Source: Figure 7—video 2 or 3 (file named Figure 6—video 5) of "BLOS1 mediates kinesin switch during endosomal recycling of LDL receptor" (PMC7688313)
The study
The authors ask how the protein BLOS1 and kinesin motors (KIF13A, KIF3) take part in the transport of recycling endosomes and LDL receptor, using mouse liver cells and the human hepatocyte line Hep G2.

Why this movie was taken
To follow recycling endosomes and microtubule tracks together in a live cell. Green is RAB11A-GFP, marking recycling endosomes; red is Tubulin Tracker Deep Red, marking microtubules. There is one boxed panel; outside it, labels show the perinuclear side (upper right) and the peripheral side (lower left). The last frame shows red only. Zeiss LSM 880 Airyscan, 0.32 s between frames; the printed clock runs from 00:00 to 01:16 (presumably min:s). Scale bar 5 µm. Magenta circles, where present, mark chosen endosomes and added arrows mark microtubule intersections. No knockdown is stated for this movie.

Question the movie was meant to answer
How do recycling endosomes move along microtubules, and what do they do where microtubules cross?

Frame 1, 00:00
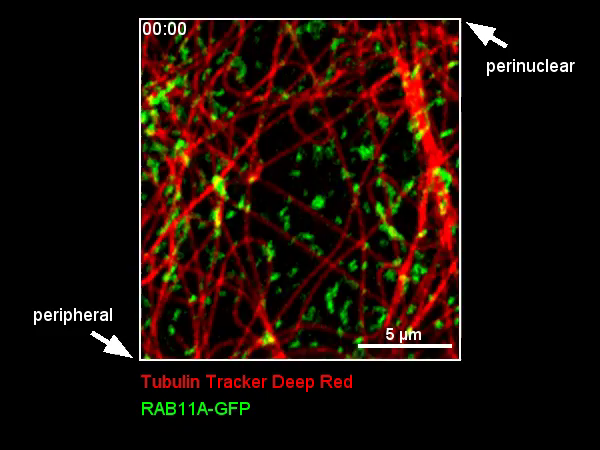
RAB11A, a small GTPase on recycling endosomes, marks the compartment that returns internalised receptors such as the LDL receptor to the plasma membrane, here in a living liver-derived cell. From other work, these carriers travel on microtubules: plus-end-directed kinesins, including KIF13A and KIF3, generally haul them outward, while dynein pulls them back toward the cell centre. BLOS1 is proposed to help link or coordinate the kinesins. Where two microtubules cross, a carrier with several motors might pass, pause, reverse or switch tracks, and following endosomes and tracks together tests this.

At the start, the cell has many RAB11A endosomes, both compact puncta and short, irregular tubules, scattered between the perinuclear and peripheral sides rather than gathered in one cluster. The microtubules form a thick bundle on the perinuclear side, dense meshes, and a sparser central region where single filaments curve and cross, offering carriers a choice of routes. Several endosomes overlap filaments or sit at crossings, and an elongated group lies along tracks beside the bundle, as expected for docked cargo. Others lie in gaps; they may be untethered, or held by actin or by microtubules too faint or out of focus to see. One frame cannot show which are moving, and overlap alone does not prove motor attachment.

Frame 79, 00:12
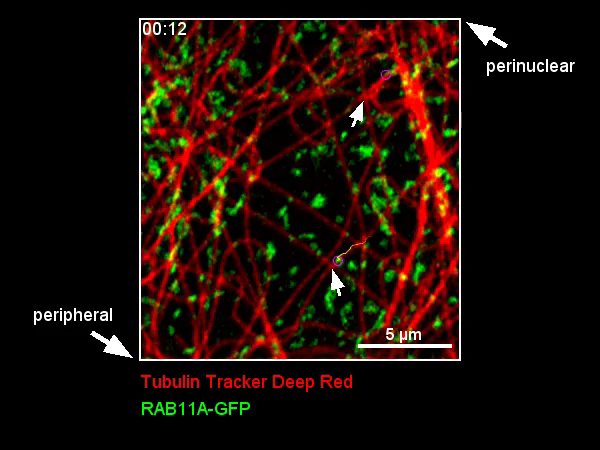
A RAB11A endosome makes a directed run toward the cell periphery, probably pulled by a plus-end-directed kinesin. Between about 00:05 and 00:12 the circled carrier leaves the lower end of the elongated endosome group and covers nearly 3 µm, averaging about 0.35 µm/s. Just before the first marked crossing, near 00:06–00:07, it almost stops for about a second. It then passes the junction without reversing, continues along the filament leading outward and is now nearing a second crossing. The brief halt might be its motors negotiating the obstacle or engaging the other track. Microtubule polarity is not labelled, so kinesin remains an inference.

Most other endosomes only jiggle or change shape nearby, so long runs are the exception here. The elongated group reshapes into a loop, suggesting flexible membranes or bending tracks, while the main microtubule layout persists. A second endosome is now marked beside the perinuclear bundle, with a crossing ahead; its behaviour is still unknown.

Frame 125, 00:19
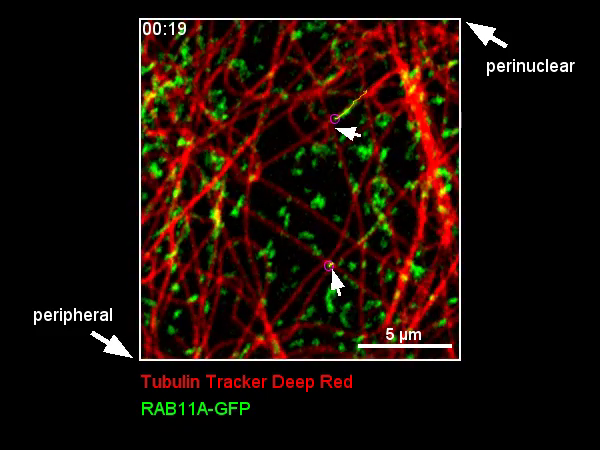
Microtubule crossings now act as pause points for RAB11A endosomes, without an obvious return toward the cell centre. The first carrier moves only about another 0.5 µm, mostly before 00:14, then stays almost fixed at its second crossing. Motors engaging both filaments could hold it in a tug-of-war, or the crossing filament could block it; opposing dynein is another possibility.

The second carrier leaves the perinuclear bundle outward and covers about 3.5 µm overall. It runs at roughly 0.7 µm/s until about 00:14, hardly advances until about 00:17 at its marked crossing, then resumes at about the same speed and comes within roughly 0.5 µm of another junction. That speed fits kinesin-driven transport, and the resumption shows that its pause is reversible.

From about 00:15 a thin RAB11A tubule grows out past the tail of the looped group, along a straight filament that crosses it, and its tip reaches the first crossing by about 00:19. The compact endosome on the perinuclear side of the group shrinks meanwhile, so it probably supplies the tubule, which slides past the group. Membrane drawn from the group itself would look similar where the two overlap.

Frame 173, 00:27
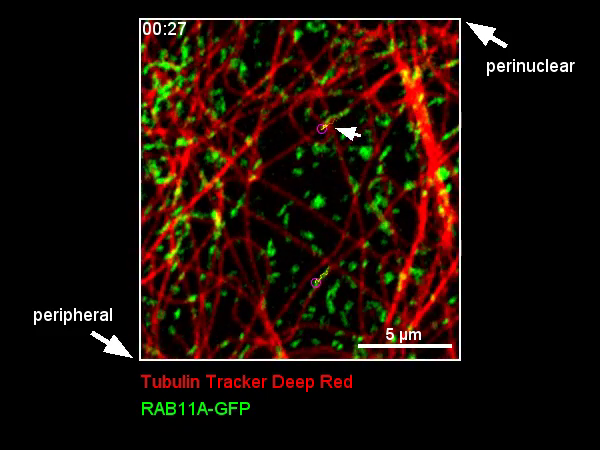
RAB11A endosomes held at microtubule crossings are now released outward, so these pauses are temporary and neither carrier makes a sustained return toward the cell centre. The first carrier stays at its second crossing until about 00:22, roughly 9 s in all, then creeps off and advances along the peripheral filament at about 0.25–0.3 µm/s from 00:24. One motor team has probably won a tug-of-war, or motors bound to the crossing filament have let go.

The second carrier lingers at its junction, slips back slightly near 00:21, and then advances only about 0.8 µm in hesitant steps, hardly moving from 00:24 to 00:26.

The RAB11A tubule separates from the looped group by about 00:21 as one thin segment about 2 µm long and slides outward at about 0.5 µm/s. It goes straight through the first crossing, reaches the second by about 00:25 and has nearly cleared it by 00:27, with no stop like the first carrier's 9 s. The same crossing thus holds one carrier and lets another through, so the carrier's shape or motors must matter as well as the tracks. The tubule catches up with the first carrier there, about when that carrier speeds up; they may be coupled, but coincidence is possible.

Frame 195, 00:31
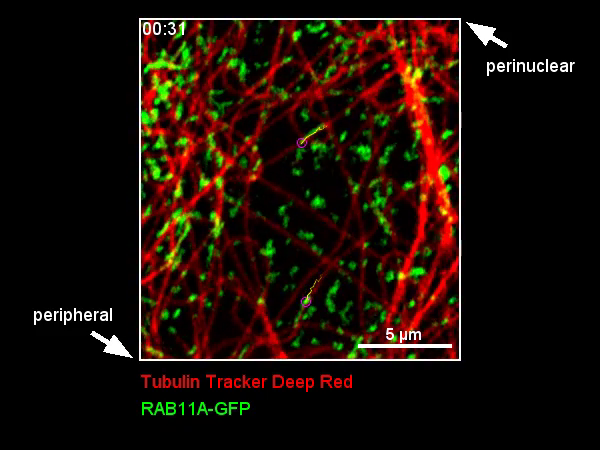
The second RAB11A carrier now breaks free of its junction and resumes outward transport, showing again that a crossing delays a carrier without necessarily turning it back. It creeps only about 0.6 µm until roughly 00:30, then gains another 0.8 µm in just over a second along the single filament leading toward a dense microtubule node. This gradual release followed by a sprint would fit motors disengaging from the crossing filament, after which kinesins on one track pull with little opposition. Recruitment of extra motors, or loss of dynein engagement, could look the same.

The first carrier continues outward by a little over 1 µm, at about 0.4 µm/s until 00:29 and more slowly afterward. The RAB11A tubule that caught up with it now emerges on its outward side along the same curving track, its tip 1–1.5 µm ahead of the carrier. One RAB11A structure can therefore pass another on a filament or close pair of filaments, and a punctum on the track is not an absolute block. The carrier's slowing could reflect drag, motor turnover or weakening contact with the tubule. Most unmarked endosomes nearby stay roughly in place, so sustained transport remains selective.

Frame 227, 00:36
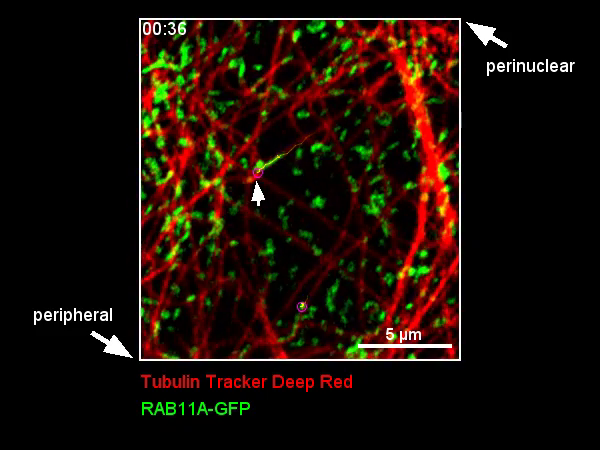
The second RAB11A carrier continues its outward run and reaches the dense microtubule node, now marked as an intersection, having covered almost 3 µm along one filament. It travels at about 1 µm/s until 00:32, nearly stops around 00:33 with no obvious crossing there, then resumes at roughly 0.5–0.7 µm/s with no clear braking before the node. The mid-track hesitation suggests that motors can stall without a junction, perhaps as they detach and rebind or briefly meet dynein opposition. Whether the node will hold the carrier is not yet visible.

The first carrier almost stops, gaining only about 0.3 µm, mostly before 00:32. The RAB11A tubule beside it slides on by another 1 µm until about 00:33, so its rear clears the carrier and a small gap opens between them; then the tubule also stalls, close to a thick bundle near the cell's lower edge of view. The carrier kept moving while the tubule lay alongside and stopped as its rear went by, which would fit a temporary link or shared motors. Independent loss of motors or a faint crossing filament could look the same.

The looped group becomes more compact as its tail shortens, consistent with flexible tubular membrane relaxing or leaving focus.

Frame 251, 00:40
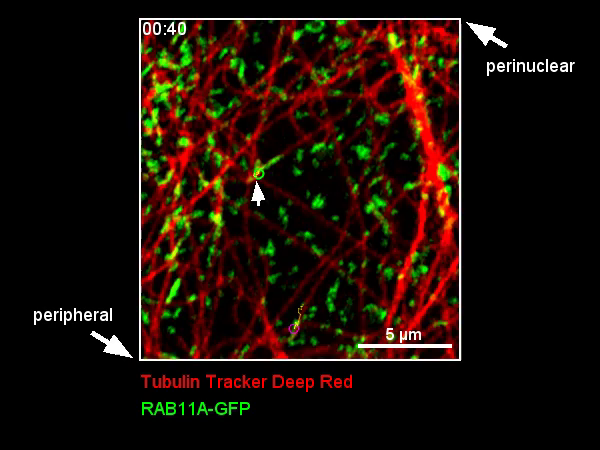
The dense microtubule node now holds the second RAB11A carrier, which settles the earlier uncertainty. For the whole interval, about 3.5 s, it stays within roughly 0.3–0.4 µm, nudging outward near 00:37 and then slipping back. That small excursion without escape suggests motors still pulling against a restraint, probably a tug-of-war between filaments or opposition from dynein; steric blocking by crowded filaments could look similar.

The first carrier ends its stall and moves a little over 1 µm outward. It creeps until 00:37, makes a short dash at roughly 0.7 µm/s that closes the gap to the rear of the stalled RAB11A tubule, then mostly waits there before creeping on. The dash into open track fits motors rebinding after partial detachment. Its slowing on contact means that queuing behind the tubule may matter now, though it did not explain the stall before.

Near the peripheral side, an unmarked elongated RAB11A carrier appears to shift about 2 µm inward, possibly dynein-driven, so transport here is probably bidirectional.

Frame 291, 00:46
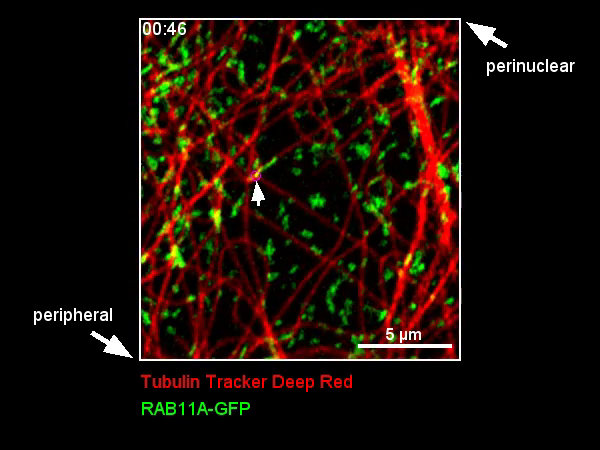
The dense microtubule node keeps holding the second RAB11A carrier, bringing its arrest to roughly 9–10 s, about as long as the first carrier's pause at its second crossing. It shifts by no more than about 0.2 µm. Thin RAB11A membrane stretches about 1 µm back along the incoming filament, while a short stub repeatedly lies along another filament entering the node. If these parts are connected, motors probably engage both tracks and pull against one another; neighbouring carriers or steric trapping could look similar.

The elongated peripheral carrier supports the earlier evidence for bidirectional transport. It moves another 1.5–2 µm inward, mostly by 00:44 at about 0.4 µm/s, then stops at a RAB11A-rich patch where filaments converge. Dynein is a plausible driver, and the resulting branched shape could reflect docking, fusion or simple overlap.

Tracking of the first carrier ends soon after 00:40, leaving its fate unresolved.

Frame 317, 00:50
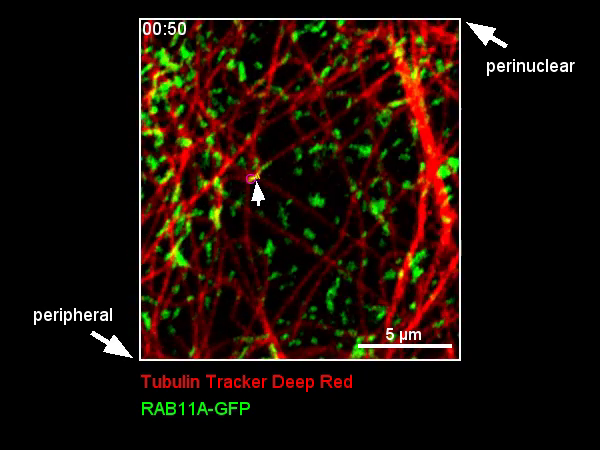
The second RAB11A carrier begins to work free of the dense microtubule node after a hold of about 13 s, the longest pause of the tracked carriers so far. It shifts only within the range of its earlier jitter until about 00:49, then its leading part advances roughly 0.3 µm past the intersection toward the periphery. This is only the first sign of release, and the carrier could still slip back.

As the front advances, RAB11A membrane still lies at the crossing, and the thin tail along the incoming filament becomes shorter and fainter. A flexible carrier is probably being drawn through the node, with motors at its front gaining the advantage while its rear remains attached. The front might instead be pinching off, or the tail leaving focus.

The inward-moving peripheral carrier stays at the RAB11A-rich patch, so its arrest there also persists. The main microtubule layout barely changes, making a change in motor engagement more likely than a large track rearrangement.

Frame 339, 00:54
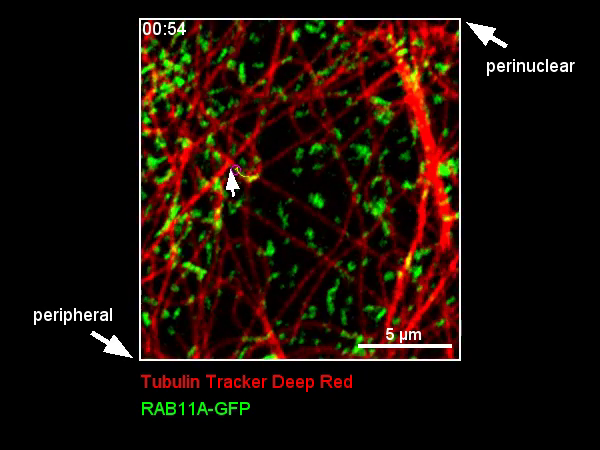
The second RAB11A carrier's release from the dense microtubule node is now confirmed: its marked front moves about another 1 µm without slipping back and reaches a new crossing, at a thick filament. Its speed averages about 0.25–0.3 µm/s, slowing as it nears this junction. The path curves sideways along a faint track instead of heading straight toward the periphery, so the carrier has probably switched filaments at the node. That fits motors on the exit track winning the tug-of-war, though bending of the filament could also curve the path.

The tail that lay along the incoming filament is drawn completely into the node by about 00:52. Most of the RAB11A membrane still sits there, and a dimmer strand of it runs beside the trajectory from the node to the marked front. The carrier is therefore probably one flexible tubule stretched around the bend, with its front pulled ahead of its bulk, although a neighbouring endosome at the node could add to the signal.

The docked peripheral carrier also leaves its RAB11A-rich patch after a stay of roughly 9 s. From about 00:50 its free arm lengthens sideways, and by about 00:53 the whole body pulls out of the patch at a steep angle to its inward path. It has probably switched to another of the converging filaments, so docking here was a temporary pause.

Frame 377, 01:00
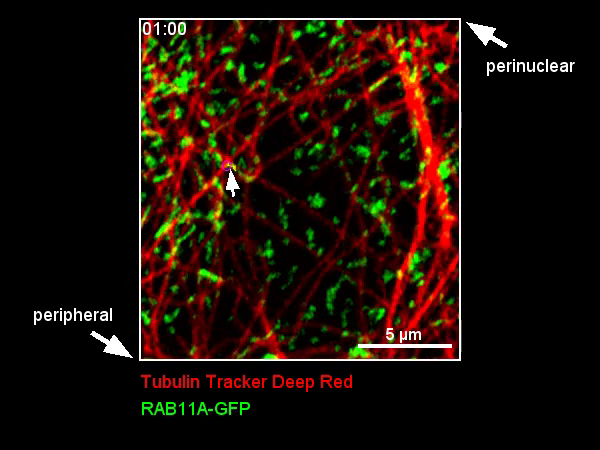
The thick microtubule now halts the second RAB11A carrier, making this another crossing pause, but a shorter one than at the dense node. The carrier's front stays within about 0.2 µm from 00:54 to roughly 00:59, then steps about 0.3 µm onto the thick filament. Motors have probably begun to engage the new track or clear the obstruction. The step is too recent to tell whether the carrier will follow this filament, cross it or slip back.

Throughout the pause, most of the RAB11A membrane remains at the node about 1 µm behind, joined to the front by a dimmer strand. As the front steps forward, the signal at the node falls to about half and the strand brightens. The front is probably pulling the rest of a single tubule after it, rather than leaving a divided fragment behind. A rear still held at the node could also have helped to anchor the front.

Near the periphery, the compact elongated carrier glides lengthwise by a little under 1 µm, at about 0.15 µm/s. Motor-driven movement is plausible, but its path is mostly sideways between the periphery and nucleus, so its direction does not suggest which motor is acting.

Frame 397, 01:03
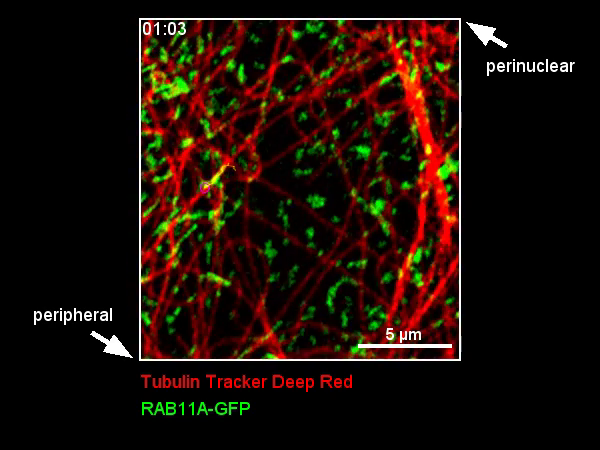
The second RAB11A carrier has now switched onto the thick microtubule and follows it toward the periphery, which settles whether its last small step was the start of a run. It covers about 1.7 µm in a little over 3 s, close to 0.5 µm/s, with no clear pause or reversal. Having approached sideways, it turns along the new filament, so this crossing probably served as a transfer point. Motors on the thick track, plausibly kinesins, now seem to pull with little opposition. The carrier also passes close to a RAB11A-rich side filament without stopping, so not every junction holds it.

The last of the carrier's RAB11A membrane leaves the node by about 01:01 and trails the front around the bend onto the thick filament, so the whole tubule has made the transfer. Only faint signal stays at the node. The rear lets go just as the front begins its run, which suggests that release of the trailing end, as well as grip at the leading end, helped to free the carrier.

The elongated carrier nearer the periphery lengthens and shifts only about 0.4 µm, consistent with a pliable tubule being stretched along its track.

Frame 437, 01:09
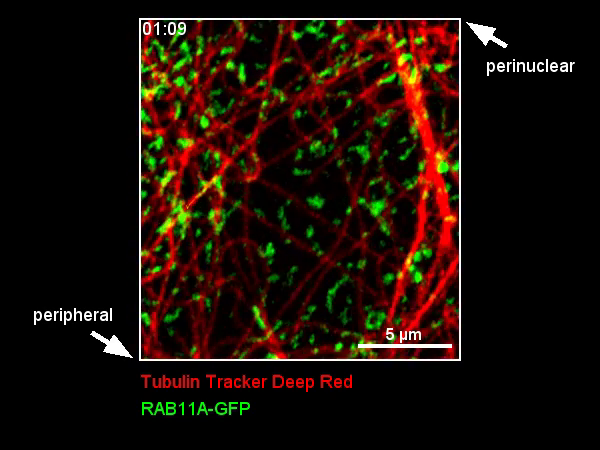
The second RAB11A carrier continues outward along the thick microtubule and stops as it enters another region of converging filaments. It covers about 1.3 µm at a fairly steady 0.5–0.6 µm/s until just before 01:06. The trajectory then ends in a small hook, suggesting a slight sideways or backward slip. Motors may be meeting competing tracks or crowded cargo there, though partial motor detachment could also halt it. Tracking stops by 01:07 beside other RAB11A membrane, so whether it pauses, docks or moves on is unresolved.

The elongated carrier nearer the periphery, which had only crept, now makes a sustained run of about 3 µm at roughly 0.5 µm/s. It keeps its tubular shape but rotates to align with a filament leading toward the thick microtubule bundle at the cell's lower edge of view. It has probably followed a bend or changed tracks; moving sideways relative to the nucleus, it does not reveal its motor.

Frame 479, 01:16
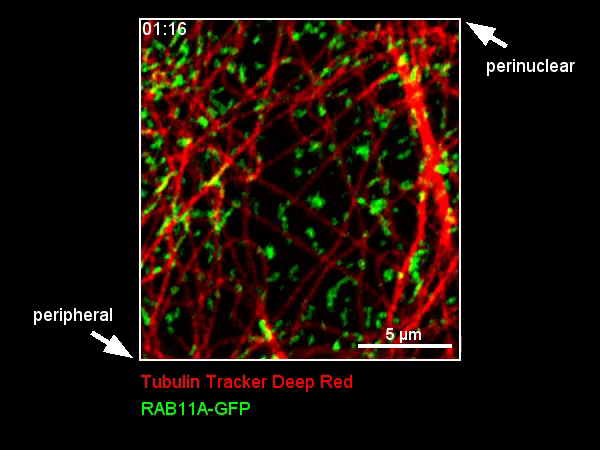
RAB11A endosomes keep pausing where tracks converge, now among unmarked carriers too. The elongated peripheral carrier advances about 1 µm to the thick bundle at the cell's lower edge of view by 01:12, then stalls and slips back about 0.3 µm. Contact with several filaments may have set motors against one another, though steric crowding could also hold it.

Beside the perinuclear bundle, a cluster of separate RAB11A puncta draws together by 01:12 into an elongated mass along the microtubules and stays there. Gathering on a shared track is likely; fusion is possible, but overlap would look similar. From about 01:14, a thin RAB11A tubule between the bundle's strands moves toward this mass, covering roughly 1.5 µm at about 0.7 µm/s and reaching its lower end by 01:16. If this is one carrier throughout, its inward course suggests dynein and strengthens the case for bidirectional transport.

The main tracks persist, so changing motor engagement remains the likelier control over pausing and release.

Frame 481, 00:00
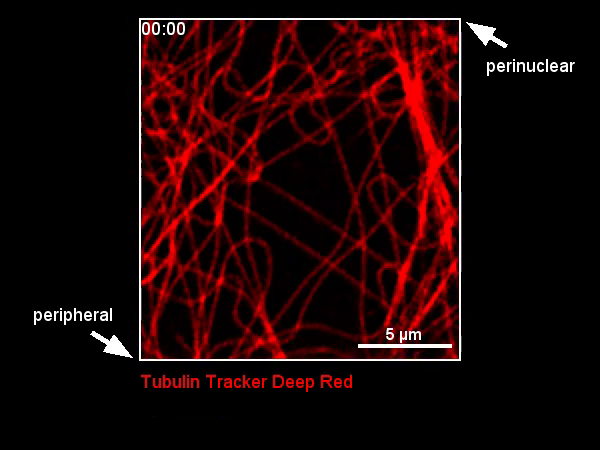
The microtubule network is now shown by itself at the start of the recording, so the RAB11A endosomes have not disappeared; only their channel is hidden. The clock has gone back to 00:00, which makes this a comparison of early tracks with those at 01:16 rather than a new biological step.

The long filaments, the perinuclear bundle and the main central crossings match closely across the 76 s. Two local differences stand out: a filament that spans part of the central gap at 01:16 is missing here, and the dense node, a tight oblique knot now, had opened into a rounded hook by then. Endosomes therefore paused, escaped and turned on a largely stable scaffold with some local remodelling, which leaves motor engagement as the likelier control. Tubulin Tracker Deep Red is a taxane-based probe, however, so it may itself stabilise microtubules.

Without the RAB11A signal, much of the central gaps shows no resolvable filaments, including where some late endosomes sat. Those carriers were probably untethered or held by something else, such as actin, though filaments out of focus could be missed.

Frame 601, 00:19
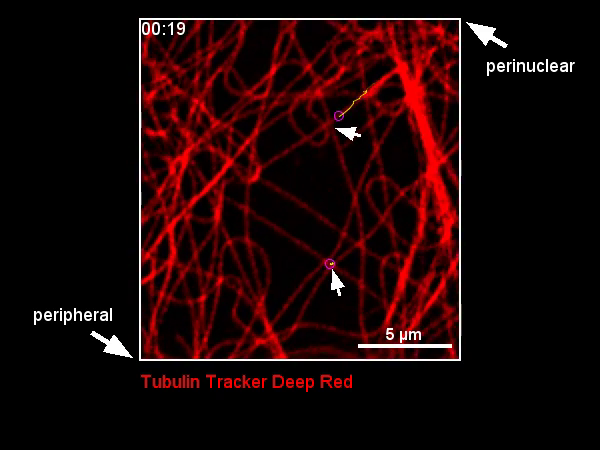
The same transport is now replayed with tracks alone, and it shows that both RAB11A carriers were moving on, and stopping at, real microtubule intersections. Their circles and trajectories still report position while the endosome signal is hidden.

The second carrier's path, from leaving the perinuclear bundle by 00:12 to 00:19, lies along one nearly straight filament that continues to the dense node. It stalls near a crossing around 00:16 but then keeps to that filament, so its motors held or regained their original track. At 00:19 it is still about 0.5 µm short of the next marked junction.

The first carrier passes a crossing near 00:06–00:09, then sits from 00:12 to 00:19 where two filaments plainly intersect. Both persist throughout, so breakage of its track did not cause the stop. A tug-of-war or steric block both remain possible, since tubulin signal shows neither motors nor which filament lies on top. In other cells, endolysosomes pause when the gap between crossing microtubules is about their own size (PMC5482975).

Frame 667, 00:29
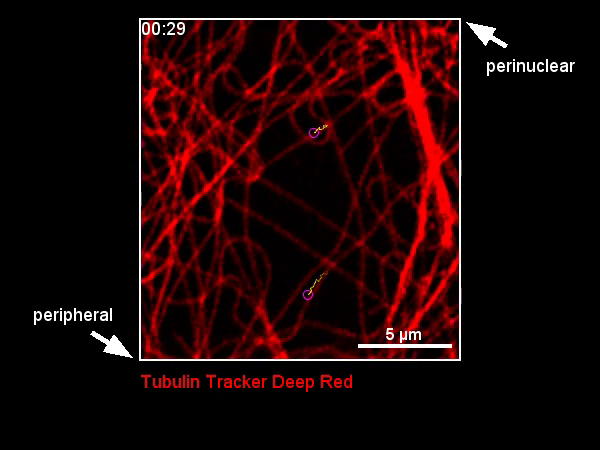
The tracks-only replay shows both RAB11A carriers leaving crossings whose filaments stay intact, so release depends on something changing at the carrier, probably motor engagement, and not on a track breaking.

The first carrier shifts only about 0.2 µm until 00:22, then moves outward at roughly 0.3 µm/s. Two filaments diverge beyond its crossing, and it appears to take the lower, curving one. The filaments run too close together here to tell whether it switched tracks or kept its own.

The second carrier reaches toward its junction, slips back about 0.2 µm near 00:21, steps forward, then stalls from 00:24 to 00:26 before gaining another 0.8 µm. It stays on the same filament toward the dense node, but that filament meets both a straight microtubule and a looped one within about 1 µm. Successive encounters could explain its hesitation, and clearing the loop could explain the sprint seen earlier after 00:30. Tug-of-war and steric obstruction remain possible.

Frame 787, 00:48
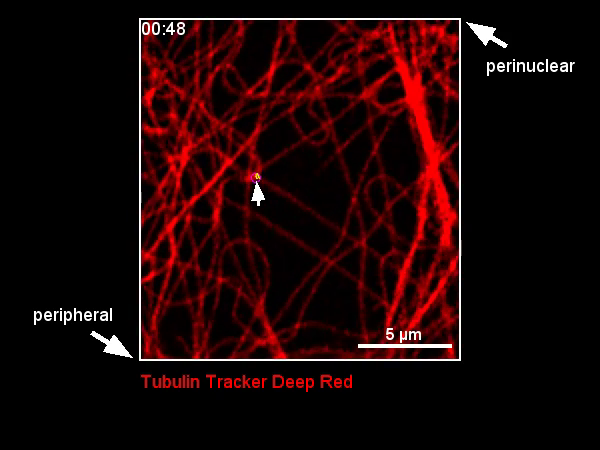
The tracks-only replay separates two kinds of RAB11A carrier stall: one at junctions and one on open filament. The second carrier clears the looped microtubule and runs along the same filament into the dense node, which supports the loop as a cause of its earlier hesitation. Several filaments converge at the node, and it stays there from about 00:36 to 00:48, jittering by roughly 0.2–0.3 µm. Its incoming filament persists, so loss of that track does not explain the hold. A tug-of-war or steric crowding still could.

The first carrier stays on the lower, curving filament. It stalls from about 00:32 to 00:36 where no crossing is resolved, favouring motor detachment or a local restraint, though a faint filament could be missed. It then gains about 1 µm by 00:39, reaching a place where another filament meets its track. Tracking ends by 00:42, so whether this junction holds it is unknown.

From about 00:35 a faint filament from the perinuclear side begins to extend beyond a microtubule it had only reached before, gaining roughly 1.5 µm across the central gap by 00:48. It is probably growing. Its older stretch brightens around 00:40, so rising into focus or a second filament alongside could contribute.

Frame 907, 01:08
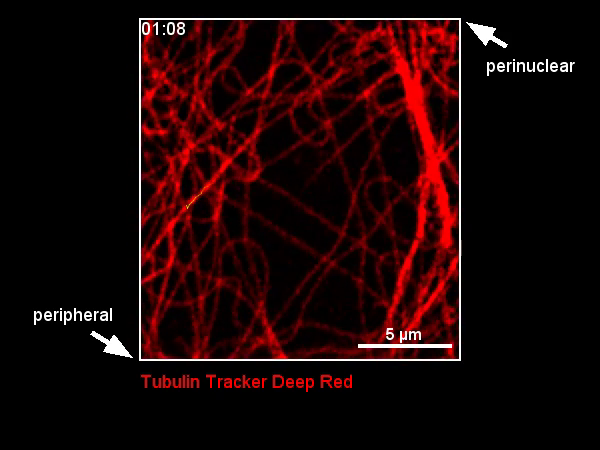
The tracks-only replay confirms that the second RAB11A carrier changes microtubules: it leaves the dense node sideways, pauses at the thick filament from about 00:55 to 00:59, then turns and follows it outward. It runs at about 0.55 µm/s from 01:01 to 01:04. The thick track, possibly a bundle, continues beyond where tracking ends, so loss of track does not explain the late stop. Other filaments meet it there, so another encounter is plausible.

The node itself has been remodelling slowly. The filament curving through it was already bent before the carrier arrived, and after the carrier has left it stands out as a smooth, rounded hook, displaced by only about 0.2 µm and stable to 01:08. The hook's lower end leads toward the carrier's exit route, so the carrier probably left along this curved filament. The marker hides the node during the pause, so whether the cargo bent the filament further cannot be told; sliding or polymer growth could also have reshaped it.

The faint filament in the central gap advances by a little under 1 µm more, at only about 0.05 µm/s, and still ends short of the next microtubule.

